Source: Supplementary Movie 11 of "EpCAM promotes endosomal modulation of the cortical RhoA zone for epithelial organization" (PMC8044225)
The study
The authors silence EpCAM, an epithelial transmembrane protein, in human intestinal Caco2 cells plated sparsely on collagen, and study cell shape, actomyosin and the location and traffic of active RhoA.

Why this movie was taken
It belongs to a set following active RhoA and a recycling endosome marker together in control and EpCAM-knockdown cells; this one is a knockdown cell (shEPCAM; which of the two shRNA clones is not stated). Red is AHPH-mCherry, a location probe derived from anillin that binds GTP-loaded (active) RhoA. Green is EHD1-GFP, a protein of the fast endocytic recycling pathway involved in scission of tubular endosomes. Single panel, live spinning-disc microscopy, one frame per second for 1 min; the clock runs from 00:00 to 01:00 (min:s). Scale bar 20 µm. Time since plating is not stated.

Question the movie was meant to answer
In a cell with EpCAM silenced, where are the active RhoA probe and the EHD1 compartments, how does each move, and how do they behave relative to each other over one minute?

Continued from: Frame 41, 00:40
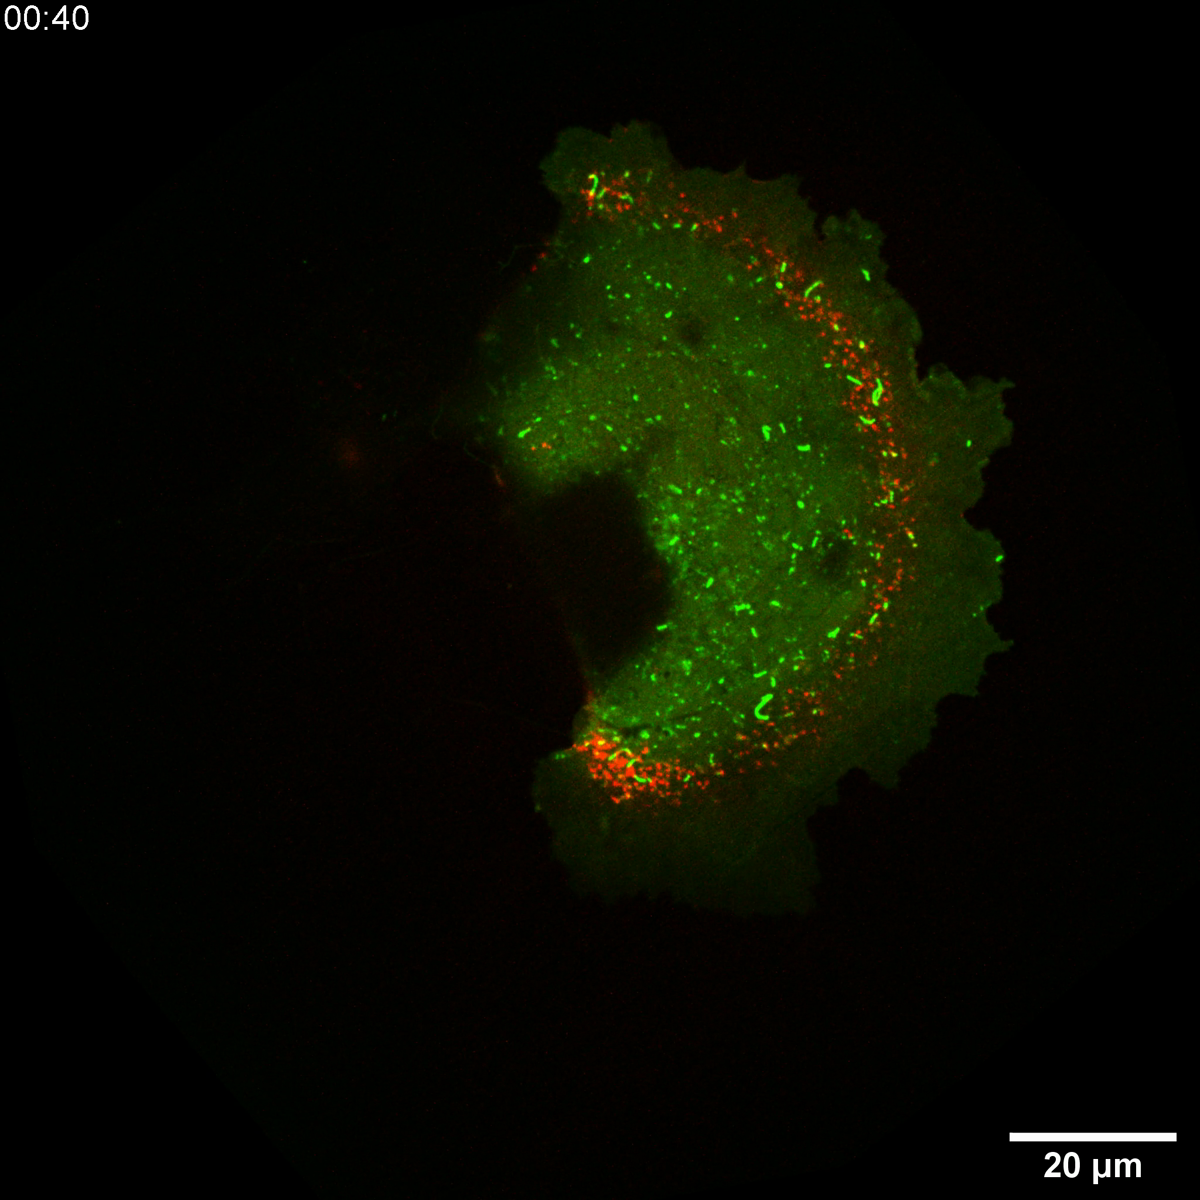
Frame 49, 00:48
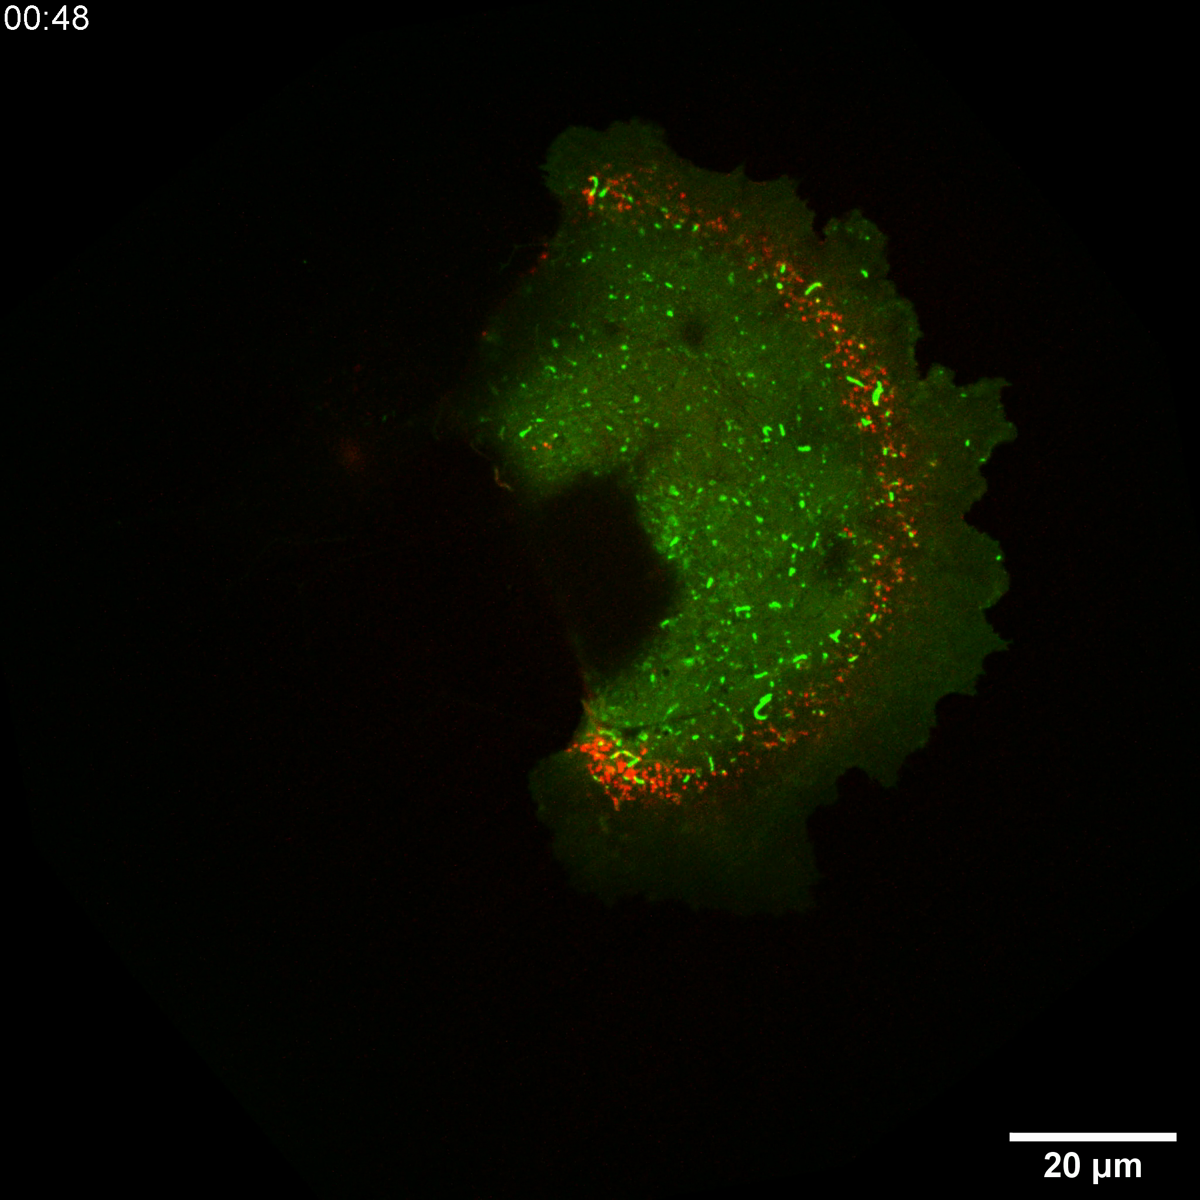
The cell still confines most active RhoA to its belt, while the EHD1 membranes beside it change shape within seconds. Near the belt's lower inner edge, a straight EHD1 rod gains a side arm and looks forked, either by branching or because a second tubule moved against it. The arched tubule in the dense RhoA cluster draws close to a neighbouring EHD1 profile, and AHPH now lies along its curve, brighter on the tubule than on its flanks. AHPH may sit on this membrane or be packed against it.

Elsewhere in the belt some spots lose their overlap while others keep both markers for many seconds, and the spot in the lamella outside the belt holds its place with both. Association therefore ranges from brief contact to lasting attachment.

At the rim, the squared lobe bulges by roughly 1 µm as its EHD1 patch shrinks, and a short tubule in another lobe reduces to a dot.

On the concave side, the AHPH-bearing remnant lengthens again into a bent thread. Folding or waving of a loose membrane strand in and out of focus now fits better than steady retraction.

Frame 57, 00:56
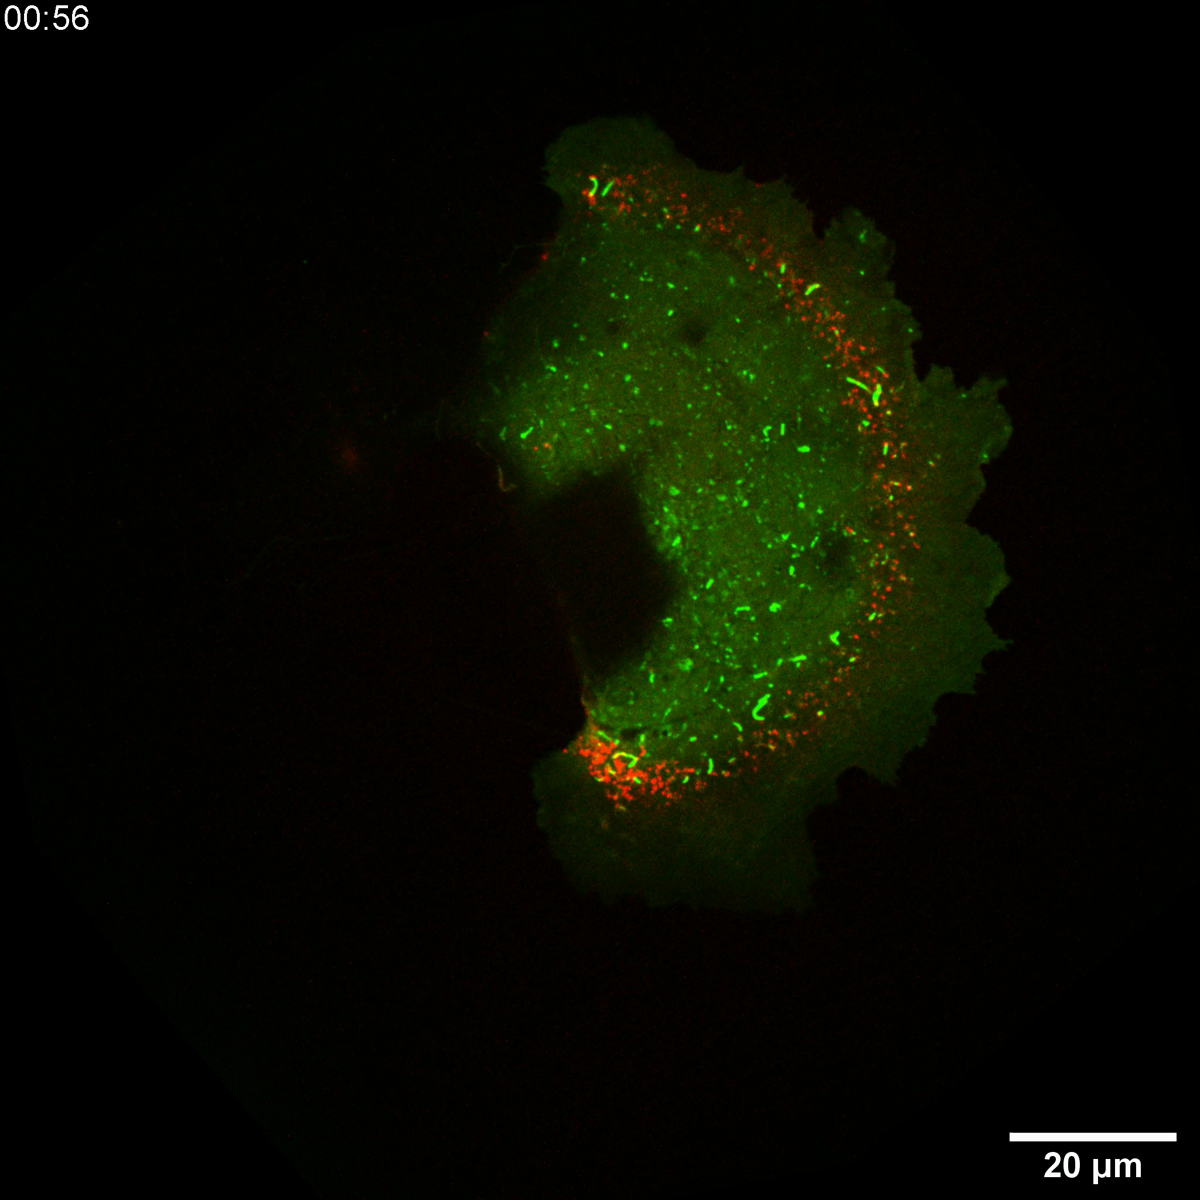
The cell keeps active RhoA in the same belt while EHD1 tubules within it meet and bend. In the belt's brightest stretch, a faint AHPH streak runs ahead of the short tubule's tip; the tubule lengthens along it until its thin end almost reaches the thick hook. The order suggests growth along a track or membrane already bearing the probe. AHPH also caps the hook's foot, so the two markers meet at the ends of these tubules more than along their shafts.

The EHD1 rod that gained a side arm becomes a compact bend, so its fork was short-lived and stable branching is unlikely. In the dense RhoA cluster, the arched tubule now joins its neighbour at a sharp corner, with AHPH still along it. The long hook on the belt's inner edge has a swollen part and thins near its middle. In vitro, EHD1 scaffolds bulge and thin membrane tubes before scission (PMC6281616), but no cut is visible here.

At the rim, the squared lobe's last strong EHD1 spot disappears and the lobe at the cell tip fills out slightly, with no matching AHPH rise at either. Outside the belt, the spot with both markers stays put as its EHD1 brightens and its AHPH holds.

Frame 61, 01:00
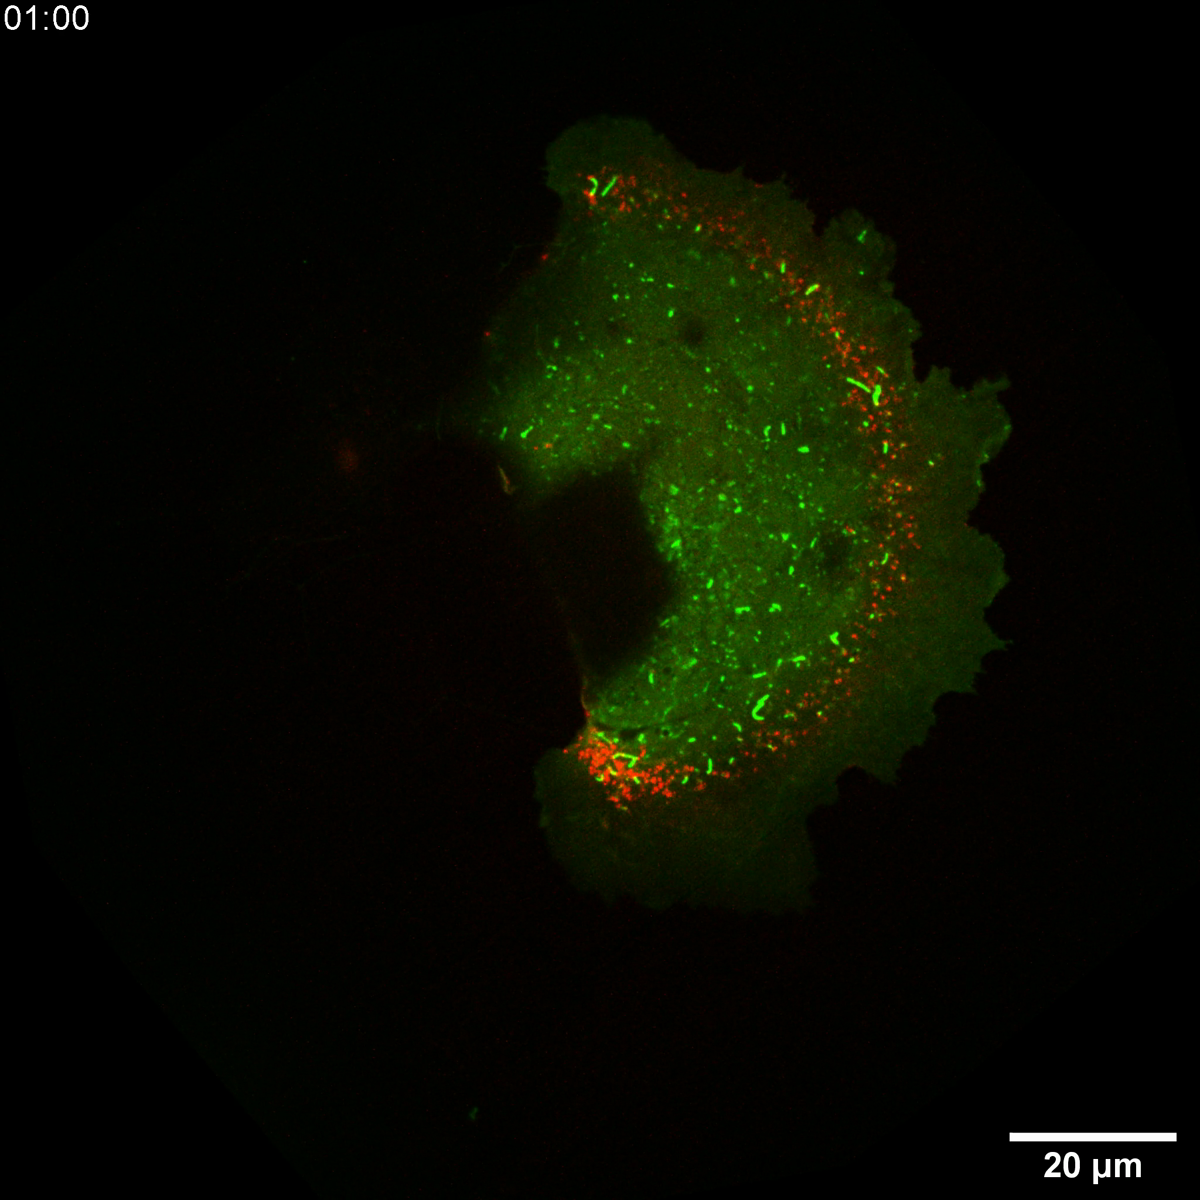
The cell ends the minute with active RhoA in the same belt and end clusters, while EHD1 tubules go on flexing and appearing inside it. The long hook on the belt's inner edge stays in one piece, so its earlier thinning has not led to visible scission. In the dense RhoA cluster the arched tubule flattens while keeping its corner contact and the AHPH along it. The tubule that approached the thick hook stays close, but a dimmer gap separates their ends, so close contact fits better than fusion, and the hook's foot keeps its AHPH cap. Farther along the belt a short curved tubule becomes distinct among AHPH puncta, by elongation, EHD1 recruitment or a focus change.

The spot ahead of the belt still carries both markers, about 20 seconds after it became distinct, without moving on.

The outline barely moves, and the loose remnant on the concave side folds tighter, as a waving strand would. Overall, active RhoA and EHD1 membranes share a zone and, in a minority of compartments, lasting contact or membrane, but long-range travel together was not seen. Whether EpCAM loss causes this arrangement requires more control cells.

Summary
An epithelial cell spreads by balancing protrusion at its rim against RhoA-driven actomyosin contraction behind it, while EHD1-dependent recycling returns membrane to the surface. This EpCAM-depleted cell keeps active RhoA in a curved belt of puncta, mostly 4–14 µm behind its edge, with a dense cluster at one end and a smaller one at the other, from 00:00 to 01:00. Individual puncta move, typically 1–2 µm per minute, but the zone stays; the dense end shifts by about 1 µm, much of it together with the cell body beside it. EHD1 tubules flex, shorten, lengthen and meet. Some outer-lamella EHD1 profiles shrink or disappear between 00:16 and 00:32, while others lengthen within the belt. Two tubules close into a thick hook around 00:32, and a third grows almost to it by 00:56. One belt tubule gains AHPH from about 00:08, carries it along nearly its whole length around 00:23, and loses much of it by 00:35 while EHD1 remains. The rim fluctuates by about 1–2 µm without net advance.

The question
The movie answers much of it. AHPH occupies the belt and end clusters, whereas EHD1 fills the cell body, enters the belt and sometimes reaches the rim (00:00, 01:00). Most puncta carry one marker, but about 30% of EHD1 spots in the belt also carry AHPH, against about 12% expected by chance there, and 28 pairs stay together for at least 15 seconds, against about 5 by chance. These pairs shift together by about a micrometre or less, so the association is lasting but nearly stationary; long-range co-transport was not seen. AHPH is found more often than chance at tubule ends but not along their middles. The knockdown close-up (Supplementary Movie 12) shows the same: an AHPH cap stays on a tubule end for a minute. At this resolution, a shared membrane and two attached ones look alike. The control cell filmed the same way (Supplementary Movie 9) is elongated, with broader AHPH patches and a compact EHD1 cluster instead of this belt, and also shows overlap above chance. One cell of each kind cannot establish what EpCAM loss changes.

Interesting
1. AHPH gathers at the ends of EHD1 tubules, and a faint AHPH streak precedes one tubule's growth (00:52–00:56). Active RhoA may mark a carrier about to form, or an actin anchor that pulls the tubule. Confidence in the end enrichment is moderate, in its function low. Faster two-colour imaging with an actin marker, and EHD1 depletion, would test it.

2. AHPH builds on and then leaves one EHD1 tubule that stays in place (00:08–00:35), as if active RhoA were loaded onto a recycling membrane and then released or switched off. Confidence in the sequence is high, in the mechanism low, because a separate vesicle could dock and depart, and the probe may also read related Rho proteins such as RhoB. Super-resolution imaging, tagged RhoA and RhoB, and a RhoA FRET sensor would separate these.

3. Active RhoA is most concentrated where the belt meets the concave margin, and this cluster persists while the nearby corner extends and retracts. Faint AHPH streaks run parallel to its outer face from about 00:08 to 00:32. It may anchor contractile cables from both margins. Confidence in its persistence is high, in anchoring low. Imaging myosin II and paxillin, then laser-cutting the cluster and measuring recoil, would test it.

